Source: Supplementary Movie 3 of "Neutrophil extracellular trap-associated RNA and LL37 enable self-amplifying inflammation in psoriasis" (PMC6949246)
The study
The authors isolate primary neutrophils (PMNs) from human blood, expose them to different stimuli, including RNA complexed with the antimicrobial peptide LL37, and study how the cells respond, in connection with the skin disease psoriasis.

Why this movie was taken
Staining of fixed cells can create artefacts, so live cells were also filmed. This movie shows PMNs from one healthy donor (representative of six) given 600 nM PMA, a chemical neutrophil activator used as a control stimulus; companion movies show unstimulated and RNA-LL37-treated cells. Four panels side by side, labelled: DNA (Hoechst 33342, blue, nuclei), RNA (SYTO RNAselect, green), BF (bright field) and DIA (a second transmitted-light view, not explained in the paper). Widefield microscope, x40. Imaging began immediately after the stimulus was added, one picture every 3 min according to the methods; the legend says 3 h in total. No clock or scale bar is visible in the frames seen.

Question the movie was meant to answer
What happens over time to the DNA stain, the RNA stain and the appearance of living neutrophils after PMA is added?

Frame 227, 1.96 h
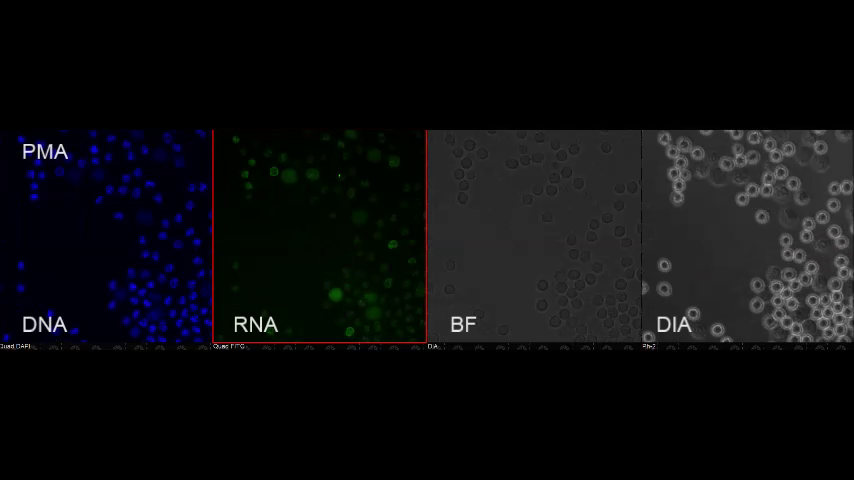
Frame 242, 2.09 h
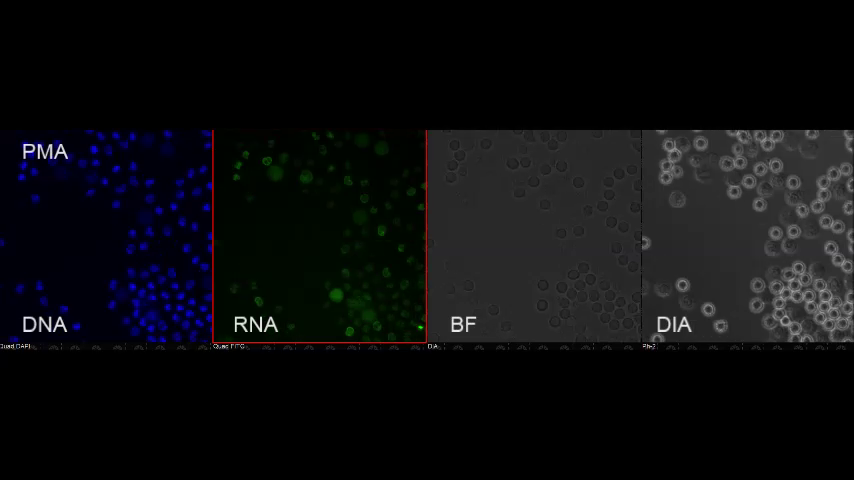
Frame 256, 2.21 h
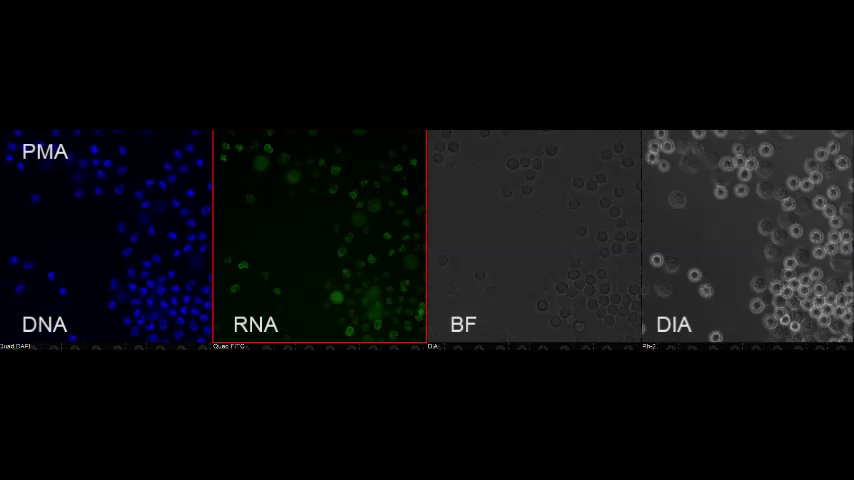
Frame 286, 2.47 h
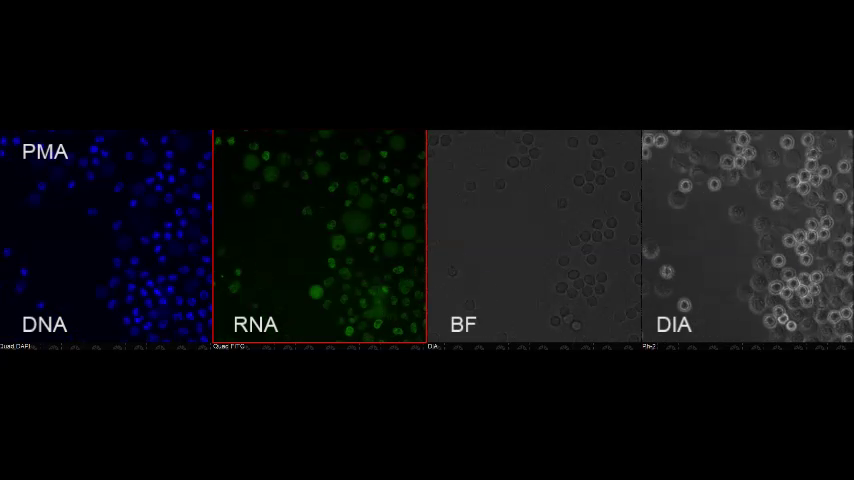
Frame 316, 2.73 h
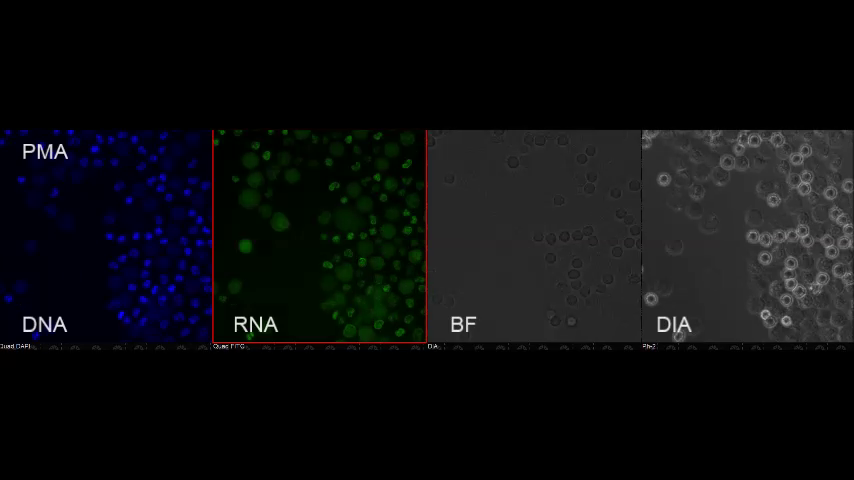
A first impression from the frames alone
Total SYTO signal increases as chromatin opens, and the stain follows DNA rather than filling cytoplasm separately. Patchy SYTO over a compact nucleus becomes an even haze of the same width as the Hoechst disc, and in the isolated ghost its total roughly triples while the cell stays in place. Simple spreading of a fixed amount of stained RNA would conserve the total. Hypotheses: decondensation exposes RNA bound to chromatin; RNA and chromatin mix into a shared gel when the nuclear envelope fails; or the dye binds opened DNA. The first two would be relevant to a study of RNA carried on NETs.

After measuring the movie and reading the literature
RNA dye rises in steps as neutrophils die
In PMA-treated neutrophils the RNA-dye signal lying on the DNA does grow in total, about three- to four-fold in the isolated cell, but it starts before the DNA opens, usually rises only modestly while the DNA opens, and in 4 of 9 hand-followed cells makes a separate large jump later; why it jumps was not tested.

No test here can say whether the dye marks RNA or DNA, or when the membrane fails: there is no RNase, DNase or membrane marker. What follows is timing only.

When PMA drives a neutrophil towards NET release, its lobed nucleus opens into a cloud of DNA that fills the cell, and later the membrane breaks (established; PMC6138659). The first reader saw the RNA dye become an even haze of the same width as the DNA and grow in total.

The growth is real. In the isolated ghost total SYTO goes from 2,758 at f285 to 8,826 at f315 and later 11,775, while Hoechst stays roughly constant. A stationary neighbour does not jump. Around compact PMA nuclei little dye lies outside the DNA (0.09 of centre), but more does in RNA-LL37 cells (0.20-0.28), so 'follows DNA' is not general.

The cause is less clear. SYTO rises before opening: 869 to 2,758 in the ghost with a compact nucleus. At first haze the ghost's total changes only 1.08-fold, but its three-fold jump comes in the image where most of its DNA spreading also happens, so this cell cannot separate the two. One cell can: T4 stays open and dim for two images, then gains 2.4-fold at nearly fixed size. A crowded cell, T5, behaves similarly. Altogether 4 of 9 followed cells show a large later jump; 5 of 9 do not, including my best match for the second named ghost, which gains mainly as it opens.

An unselected test is mixed. Seven opening steps raise SYTO relative to Hoechst by a median 1.48-fold, so opening is not pure dilution. Among 36 steps of already open discs the median is 1.06 and only two jump, T4 and T5. Unstimulated cells gave no open discs; RNA-LL37 gave two opening steps, both rising.

Phase contrast hints at membrane failure: the outline is gone at the jump in the ghost and T5, one image before it in T4, and three outlined swollen cells stay dim. Against this, one dim ghost lacks an outline, one bright disc keeps a partial rim, and an automatic ring score agrees weakly.

I favour growing dye access as the cell's barriers fail (45%) over exposure by opening alone (25%). The paper shows the overlap, and its reviewers questioned DNA binding, but it plots no such timing in what I read. The nearest paper has the same order of events without an RNA dye. A third-colour impermeant dye, with RNase or DNase, would decide.

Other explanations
(a) Opening itself exposes chromatin-bound RNA or dye sites (reader's first hypothesis): about 25%. For: 7 of 7 unselected opening steps raise the ratio (1.20-2.62), T2 x2.3, T3 total x1.6; T1's jump coincides with its main spreading. Against: T4's largest gain is at fixed size; T1, T4 totals change x1.08 and x1.10 at first haze, T5 x0.94. A ratio also rises if Hoechst is lost. (b) RNA from cytoplasm or granules mixes into the chromatin gel: about 10%. For: granule RNA in resting cells. Against: little SYTO outside compact PMA nuclei (annulus 0.09 of centre), though unstained RNA would be missed. (c) Dye binding DNA: cannot be separated from RNA here and may combine with access or (a). Reviewers raised it; RNase lowers SYTO only in part in fixed PMA NETs. (d) Hoechst dilution or competition altering SYTO brightness: about 10%; SYTO gains often accompany Hoechst falls, but T4's Hoechst falls only 13%. (e) Focus, display, codec, held frames as main cause: about 10%; stationary neighbour does not jump.

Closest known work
Nearest: PMC6138659 Neubert 2018 (opened, passages): PMA chromatin opens, fills the cell, membrane ruptures later (56, 82, 116 min); same order, no RNA dye. PMC6949246 (source, opened): same dyes and cells, RNA in NETs, overlap debated; no single-cell totals. PMC5529471 (opened, passages): live Hoechst plus impermeant Sytox Green marking neutrophil permeability; same kind of dye-access readout, different dye. PMC11239898 (opened, passages): same group; RNase rapidly removes SYTO from live PMA NETs, granule RNA with LL37, 'very low binding to DNA cannot be fully excluded'; finished NETs, not the opening step. PMC10418979 (opened, passages): chromatin and cell volume stages, no RNA dye. PMC3599614 (opened, passages): SYTO 13 plus Hoechst in neurons; nothing on this. PMC7132277: could not be opened. Left as new: only the timing of an RNA dye against opening, in a few cells.

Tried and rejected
Earlier reading that opening only dilutes SYTO: narrowed, because unselected opening steps raise SYTO/Hoechst (median 1.48, n=7). Automatic back-tracking switched cells; T11 also switched cell at f270 and is excluded. Blind ring score: weak. Totals in crowded T5, T10, T14 are neighbour-contaminated; centre ratios used instead. Saturation, display curve, codec creep and global exposure change rejected as the main cause. Compact-nucleus halo: 'follows DNA' holds in PMA (0.09) but less in RNA-LL37 (0.20-0.28).

